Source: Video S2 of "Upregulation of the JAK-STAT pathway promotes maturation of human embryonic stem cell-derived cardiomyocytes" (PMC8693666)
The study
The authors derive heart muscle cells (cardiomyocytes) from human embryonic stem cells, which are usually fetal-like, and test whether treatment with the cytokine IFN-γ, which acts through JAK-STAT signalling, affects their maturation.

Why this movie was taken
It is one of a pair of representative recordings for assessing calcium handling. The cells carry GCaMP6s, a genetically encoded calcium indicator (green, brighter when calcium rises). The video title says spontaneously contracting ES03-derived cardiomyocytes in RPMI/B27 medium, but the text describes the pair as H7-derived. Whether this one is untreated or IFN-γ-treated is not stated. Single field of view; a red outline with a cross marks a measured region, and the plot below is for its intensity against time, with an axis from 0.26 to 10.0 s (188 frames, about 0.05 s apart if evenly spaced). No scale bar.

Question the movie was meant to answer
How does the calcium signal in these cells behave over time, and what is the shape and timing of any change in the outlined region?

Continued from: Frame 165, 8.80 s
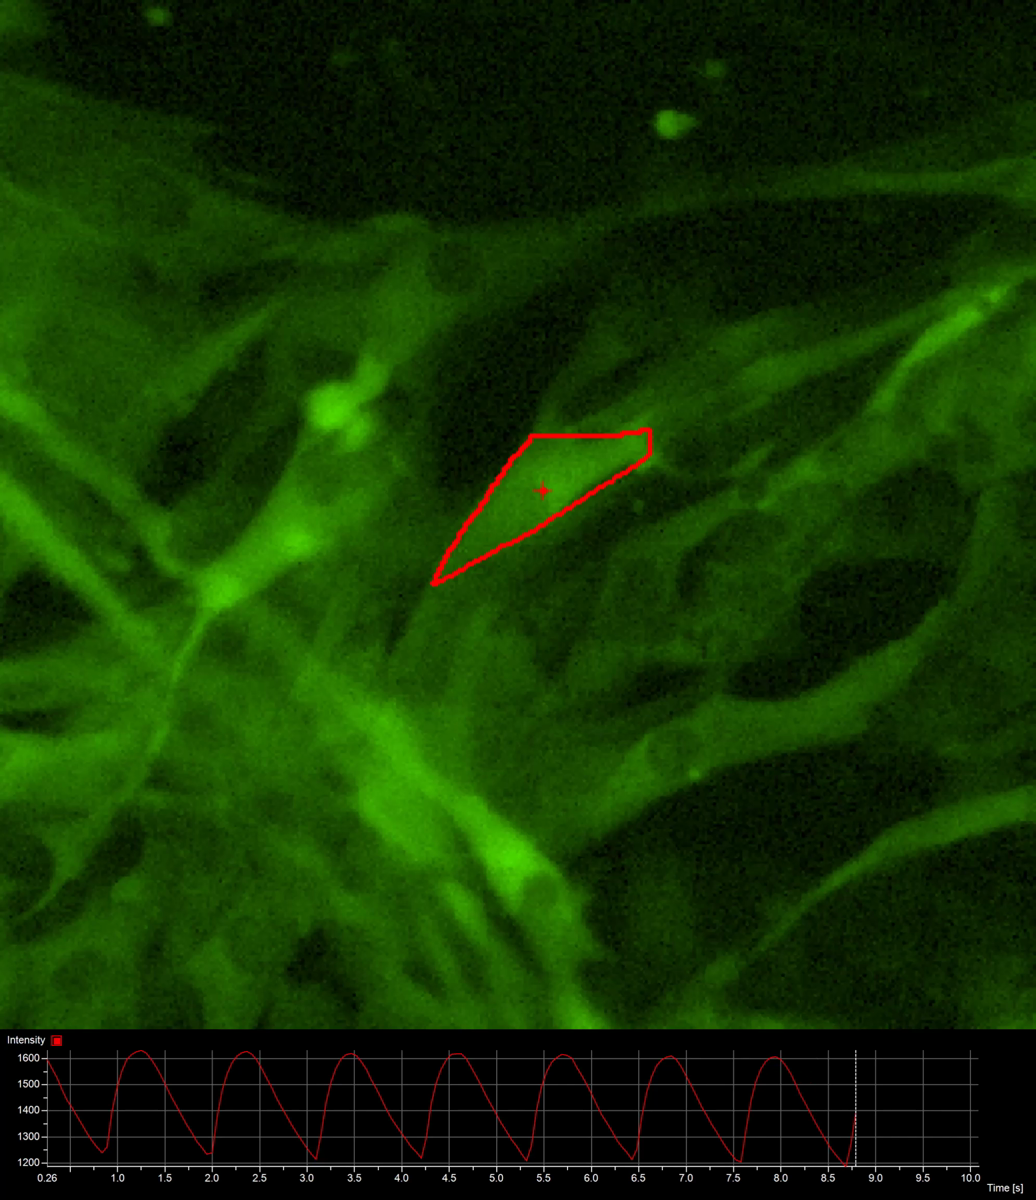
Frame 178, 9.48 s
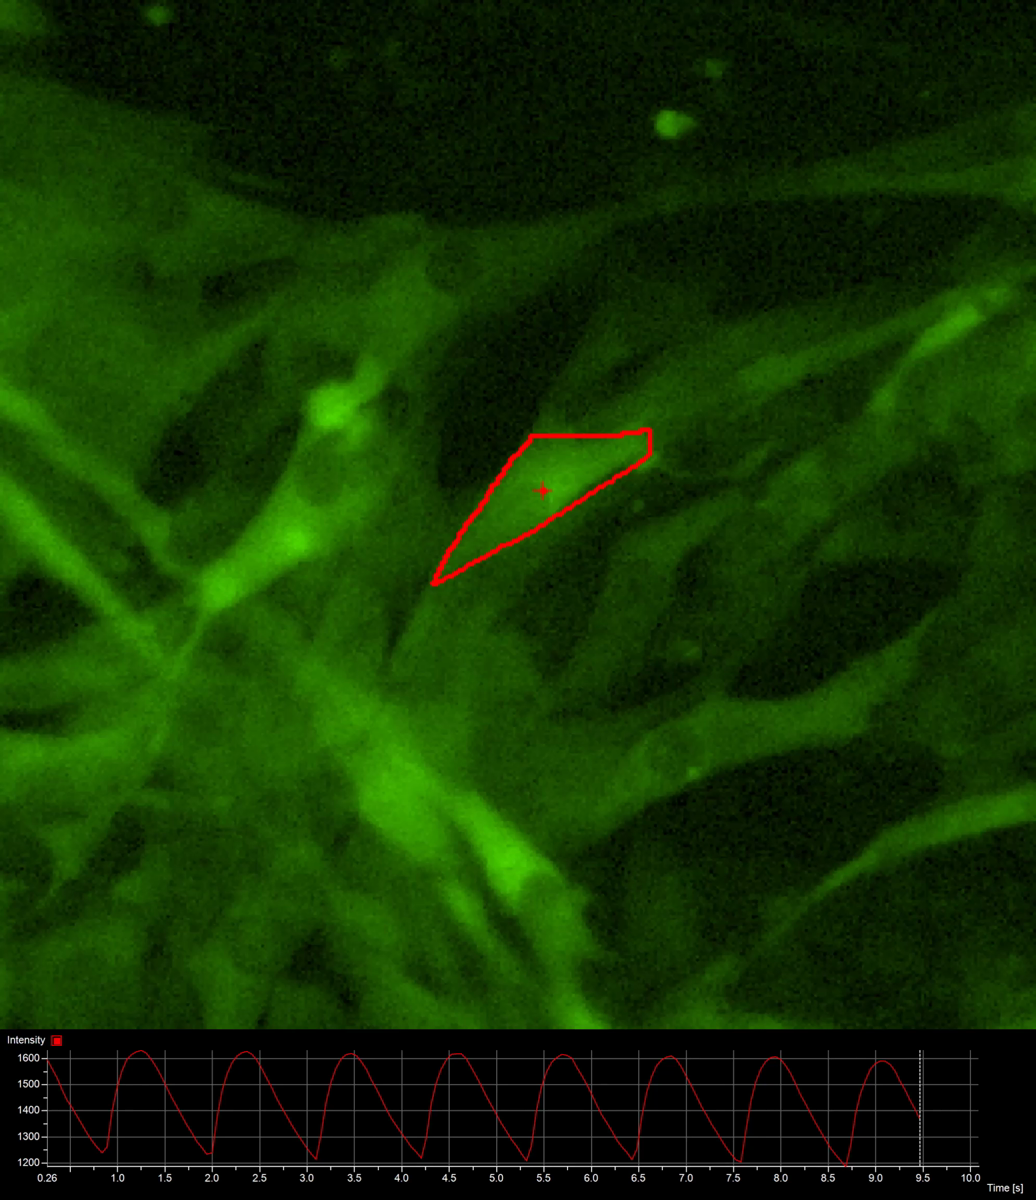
The cardiomyocytes complete their eighth full upstroke and move well into clearing it. In the outlined cell, GCaMP6s rises from about 1,195, rounds over near 1,590 at about 9.07 s, then falls to roughly 1,375 by 9.47 s. The peak comes 1.1 s after the last, so the pacemaker stays steady, and the decline follows the same course as before, so removal by SERCA and the exchanger is probably keeping pace with each load.

This is the lowest peak so far, yet the rise is still about 400 units. Peaks have now slipped about 40 units and troughs about 50. A small shift of the whole signal explains this better than weaker release; movement is a likely source, since the isolated round body has not dimmed as shared bleaching would predict.

Neighbouring cells brighten and dim together. The thin process is crisp at 8.91 s but softens by 9.01–9.11 s, with surrounding cells near their brightest. The cells are about halfway back to rest at the fluorescence peak, as in every earlier beat, so relaxation again starts before GCaMP6s reports calcium loss.

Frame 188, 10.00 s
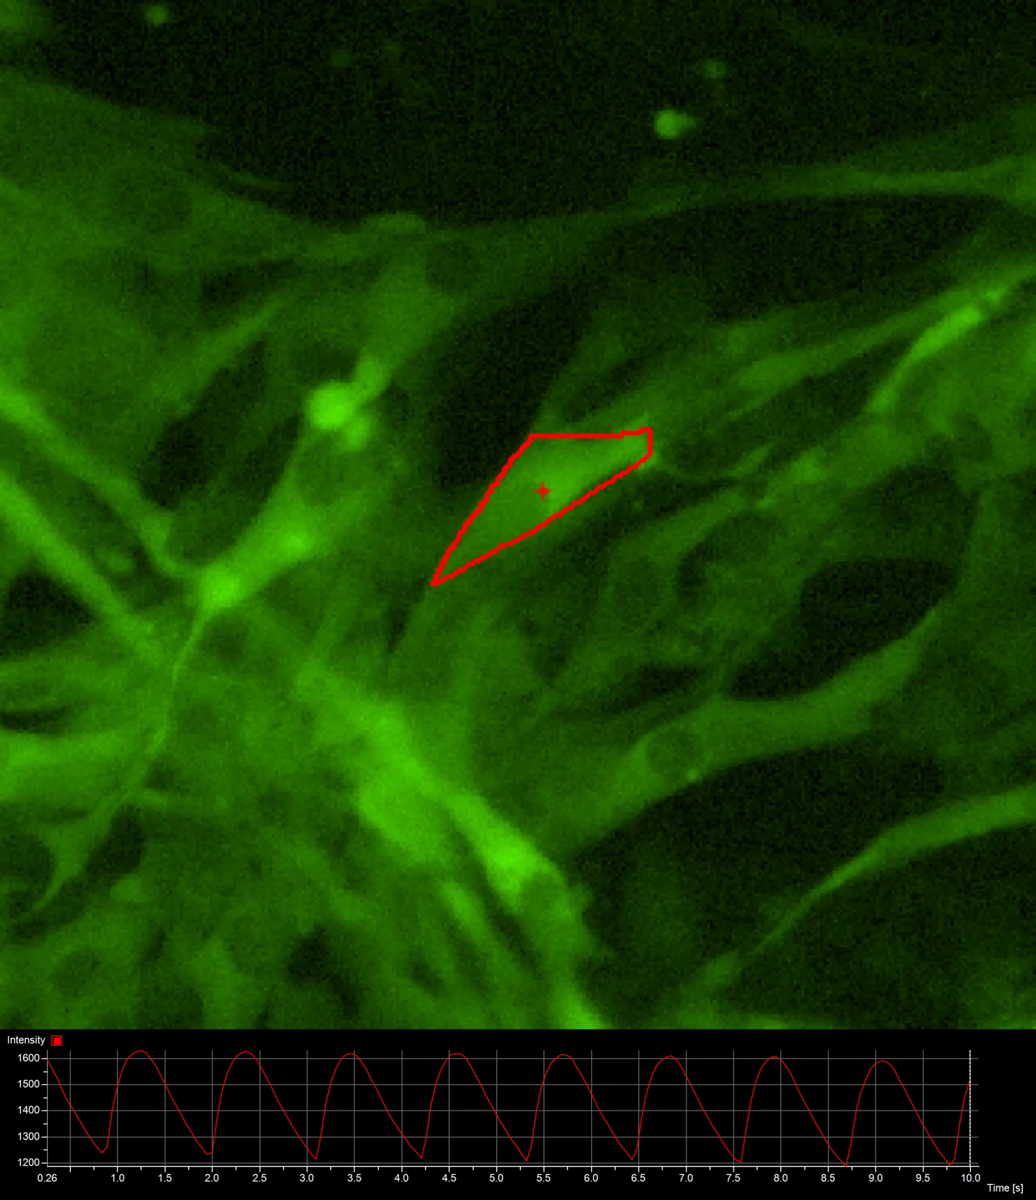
The cardiomyocytes finish clearing calcium from their eighth full beat and fire the ninth as the recording ends. In the outlined cell, GCaMP6s falls from about 1,375 to a trough near 1,195 at 9.8 s, then regains over 300 units in roughly 0.2 s, fitting abrupt calcium entry and reticulum release. This trough matches the last, so the downward drift is not steady. Eight trough-to-trough cycles average 1.12 s, indicating a regular pacemaker.

Neighbouring cells brighten together while the isolated round body stays steady. The thin process is soft at 9.74 s but sharp along its length by 9.90 s, well before the fluorescence peak, again fitting early shortening.

Over the recording, the outlined cell repeats a fast rise and slower fall, with no resting plateau or missed beats. The cells nevertheless lie still for the last 0.2-0.3 s of each cycle while fluorescence keeps falling, so slow sensor unbinding is a more likely cause of the missing plateau than calcium high enough to sustain contraction, though some incomplete clearance cannot be excluded. Without the treatment identity or a matched comparison, these kinetics cannot show how IFN-γ affects maturation.

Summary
These human embryonic stem cell-derived cardiomyocytes work as a self-paced, coupled network. In such cells generally, depolarisation opens L-type calcium channels, the sarcoplasmic reticulum releases more calcium, and myofilaments shorten. SERCA and the sodium-calcium exchanger then clear the calcium. The movie shows only GCaMP6s signal and cell motion, so those molecular steps are inferred.

The recording opens high on a transient that falls until about 0.85 s. Eight full beats follow, peaking near 1.25, 2.35, 3.45, 4.6, 5.7, 6.85, 7.95 and 9.07 s, and a ninth is rising at 10.0 s. The network brightens and dims together while an isolated round body stays steady, which suggests shared excitation, probably through gap junctions. In each beat the cells shift, and thin processes and nuclear outlines sharpen, as the upstroke begins. Movement is greatest 0.1-0.2 s after the trough, is half undone by the fluorescence peak, and is over by about 0.8 s. The outlined cell's peaks slip from about 1,630 to 1,590 and its troughs from 1,240 to 1,195, but its transient stays near 400 units and its rhythm does not falter. The round body does not dim, so shared bleaching is not a good explanation for this drift.

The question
The movie answers the question clearly for the outlined cell's signal, and only partly for its calcium handling. The signal repeats every 1.12 s on average (about 54 per minute), without missed or extra beats. Each transient rises in about 0.4 s, with half the climb in about 0.13 s, rounds over, then falls almost straight for about 0.7 s, with no resting plateau. The complete trace at 10.0 s shows this best; 3.12 s and 5.83 s show decline and peak. The kymograph shows neighbours with the same abrupt onset and slower fade; its one longer cycle, near 2.7 s, comes from two repeated images. The signal halves about 0.36 s after its peak, close to the 0.35 s reported for calcium leaving purified GCaMP6s at 37 °C (PMC5138832), so the decline may mostly reflect the sensor and says little about SERCA or exchanger speed. Without treatment identity or a matched comparison, IFN-γ's effect cannot be judged.

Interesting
1. Contraction leads the reported calcium peak in all eight full beats. The cells reach full displacement about 0.2-0.3 s before fluorescence peaks and are already half relaxed at that peak (for example 7.66 s and 8.02 s). GCaMP6s lag is the simplest explanation. I am confident of the order but less so of its cause, since neighbours may also pull on one another. Brightfield motion tracking with a faster calcium dye would test it.

2. No calcium wavefront is resolved across the network. Most regions begin to rise within about 40 ms of one another, less than one frame, with no clear direction; the later half-rise differs more, region by region, and repeatably. Conduction may cross this small field within one frame, or the cells may follow a pacemaker outside it. I am confident of the synchrony but not its cause. Fast voltage imaging with and without a gap-junction blocker would test it.

3. The outlined cell begins each beat before its signal levels off, yet the network has been mechanically still for 0.2-0.3 s. This favours calcium slowly leaving the sensor over calcium high enough to hold contraction, though some incomplete clearance could remain below that threshold. Slowing or briefly stopping the beat, then using a calibrated fast dye with SERCA or exchanger inhibition, would separate them.

